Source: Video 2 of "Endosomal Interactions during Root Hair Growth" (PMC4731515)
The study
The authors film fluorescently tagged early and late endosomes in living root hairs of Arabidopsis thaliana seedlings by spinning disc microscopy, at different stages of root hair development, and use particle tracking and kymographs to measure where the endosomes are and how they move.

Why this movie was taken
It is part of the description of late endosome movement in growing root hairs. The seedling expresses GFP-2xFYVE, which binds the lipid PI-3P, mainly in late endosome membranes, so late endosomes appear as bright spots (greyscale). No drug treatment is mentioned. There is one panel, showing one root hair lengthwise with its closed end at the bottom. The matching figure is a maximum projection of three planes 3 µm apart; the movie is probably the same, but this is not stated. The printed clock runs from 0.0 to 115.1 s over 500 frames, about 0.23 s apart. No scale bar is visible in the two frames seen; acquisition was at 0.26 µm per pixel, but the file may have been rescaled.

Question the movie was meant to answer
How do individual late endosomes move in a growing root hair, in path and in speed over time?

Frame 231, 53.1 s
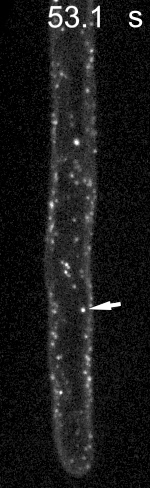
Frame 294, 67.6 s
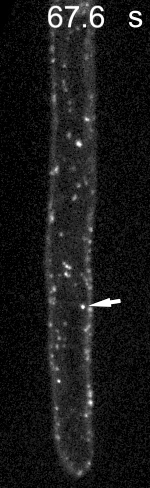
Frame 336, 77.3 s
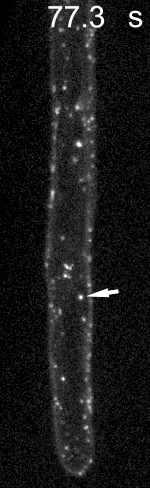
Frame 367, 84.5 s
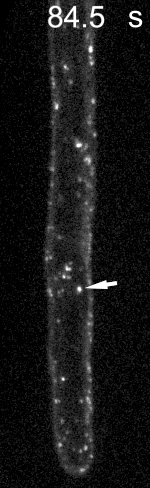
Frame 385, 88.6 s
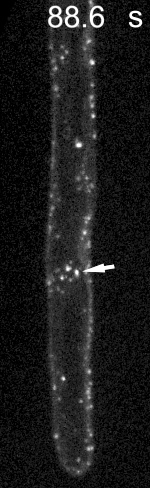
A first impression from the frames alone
The bunch looks like a string anchored at one end, whose other end later swings out and releases members. Seen: from about 43 to 77 s the bunch keeps nearly the same arrangement, a bent trio beside a pair. From about 89 s it opens, but its brightest member nearest the opposite flank stays almost exactly in place to the end, while other members spread obliquely toward the arrow-side flank, tighten again near 105 s and reopen into a spaced row by 114 s. One endosome near the basal end moves away late. Inference: these endosomes may be beaded on a strand or membrane attached at one point, with tension or motors acting on the free part. This goes beyond reversible clustering, because the geometry persists and one member remains fixed. Projection could place unconnected endosomes in a line.

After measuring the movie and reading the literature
Parked endosome cluster draws out into a row
In one root hair, a small group of late endosomes parks in the middle of the cell and later draws out into a straight row while one member stays put; whether they share a track or hang on a strand cannot be told from this movie.

What is missing comes first. No cytoskeleton or membrane was imaged, depth is lost, and there is one event in one hair, so the cause cannot be tested here.

A handful of late endosomes arrives mid-shank as a loose convoy and parks (frames 60-125). From about 43 to 77 s it keeps its trio-and-pair shape, the two bright spots A and Q staying 2.0-2.6 µm apart. The reader saw this correctly.

The fixed member is real, with a correction. A is detected in 116 of 116 frames from 385 to the end and barely moves (SD 0.08 x 0.17 µm). But while the bunch opened (frames 336-385) A moved 1.07 µm one way and Q the other. The early swing was not a pivot on A. Nor is A the brightest member, or clearly the end: a fainter spot lies beyond it.

Stillness is not special. Two of two reference spots, 26 and 36 µm away, are about as still, and 8 of 11 long parked segments lie outside the bunch.

The last seconds are more interesting. Four members, A included, draw into a line: the residual falls from 0.37 to 0.02 µm and is at most 0.13 µm in 8 of 8 frames 490-497. By the same rule only 1 of 160 windows elsewhere is as straight. Movement rises with distance from A: about 0.3, 0.8, 2.4, 4.3 and 9 µm. A stretched string would do this; so would endosomes leaving front-first along a track. Against a single fixed track, only one of two followers retraces the leader. Against a string, the leader and the spot beyond A lie off the line.

Coupling tests are weak. A and Q correlate in y before release (r 0.71, p 0.006), not in x, and p is 0.056 in a shorter window; other pairs give anticorrelations of similar nominal strength. Earlier, A-Q co-motion is no stronger than with a distant spot.

No row was seen in 4 of 4 other movies, on sampled frames; parked endosomes with mobile partners appear in 2 of 4.

The paper reports stop-and-go motion in this movie and tethered-looking pairs elsewhere. Figure 4 leaves the bunch unmarked, and Figure 7 marks no row. Golgi 'clusters or chains' that dissolve are the closest outside parallel.

Seen: one parked group, one long-still member, staggered departures, one unusually straight row. Inferred: stop-and-go transport on a shared linear support, probably actin. Untested: strand, anchor, tension.

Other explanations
1. Beads on a strand anchored at A. About 15%.
For: straight late row; graded displacement with A nearly still; A-Q y correlation, frames 390-475, r 0.71, p 0.006, with A-B (-0.52, p 0.43) and Q-B (-0.26, p 0.70) not significant, and again in 400-475 (0.76, p 0.006).
Against: in the opening (336-385) A moved 1 µm left while Q moved right. A-Q length grew from 2.2 to 4.3 µm; this rules out a rigid link, not an elastic one. The correlation is y only, p 0.056 in 425-475, and one of many tests; A-F y (p 0.018), Q-S y (p 0.004) and F-S x (p 0.012) are anticorrelated at similar nominal strength. In 135-336 A-Q y (0.57, p 0.23) is no stronger than A-B (0.58) or Q-B (0.82). S, beyond A, is off the line.

2. Pairwise or small-group tethering ('dancing') without an anchor. About 12%.
For: prolonged spacing, the published 1.5 µm phase, Movie 5.
Against: parked neighbours keep spacing untethered; spacing here exceeds the paper's 1 µm criterion.

3. Chance alignment in projection. About 4%.
For: post hoc choice of four spots; probably three projected planes.
Against: 1 of 160 comparison windows as straight; gradual straightening.

4. Drift, splice or bleaching: below 1%. The remainder is unassigned.

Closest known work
Nearest: PMC4731515 (opened; source). Same: parking, prolonged spacing and abrupt separation in the same marker, with stop-and-go reported in this very movie. Differs: pairs or mergers.
PMC5853478 (opened, keyword passages): Golgi bodies in mRFP-AtCASP Arabidopsis lines form temporary 'clusters or chains' that dissolve after a few seconds, individuals continuing along their own trajectories. Same: chain and dispersal. Differs: Golgi, leaf epidermis, overexpressed golgin.
PMC3953408 (opened, keyword passages): root hair mitochondria mostly move along longitudinal F-actin bundles. Supports shared tracks.
PMC13680970 (opened, keyword passages): engineered changes in organelle motility; no late endosome row in the passages returned.
Not opened: PMC3792037, PMC4591342.
Left as new: one late-endosome cluster that draws out into a straight row beside a parked member, in one hair.

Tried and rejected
Step correlations at lags 4, 15 and 40 frames: long lags dominated by slow trends shared with distant spots, replaced by detrended phase-randomised tests. Spots B and L were first picked at wrong coordinates and corrected; a check's B and L values discarded. Backward tracks of P, Q and R merge, so early identities are not used for them; 'Q' in a check follows the bright upper spot, which holds several members before about frame 428 and again about 455-488. Intensity along the row exceeds parallel lines, but the spots make the row, so it shows no strand. The arrowed endosome as trigger: opening begins before it reaches the bunch near frame 385. My first version called the row brief and an ordinary file on one track; a check showed it straighter than the comparison windows and only partly retraced, so I lowered the best reading from 75 to 65% and raised the string from 7 to 15%.

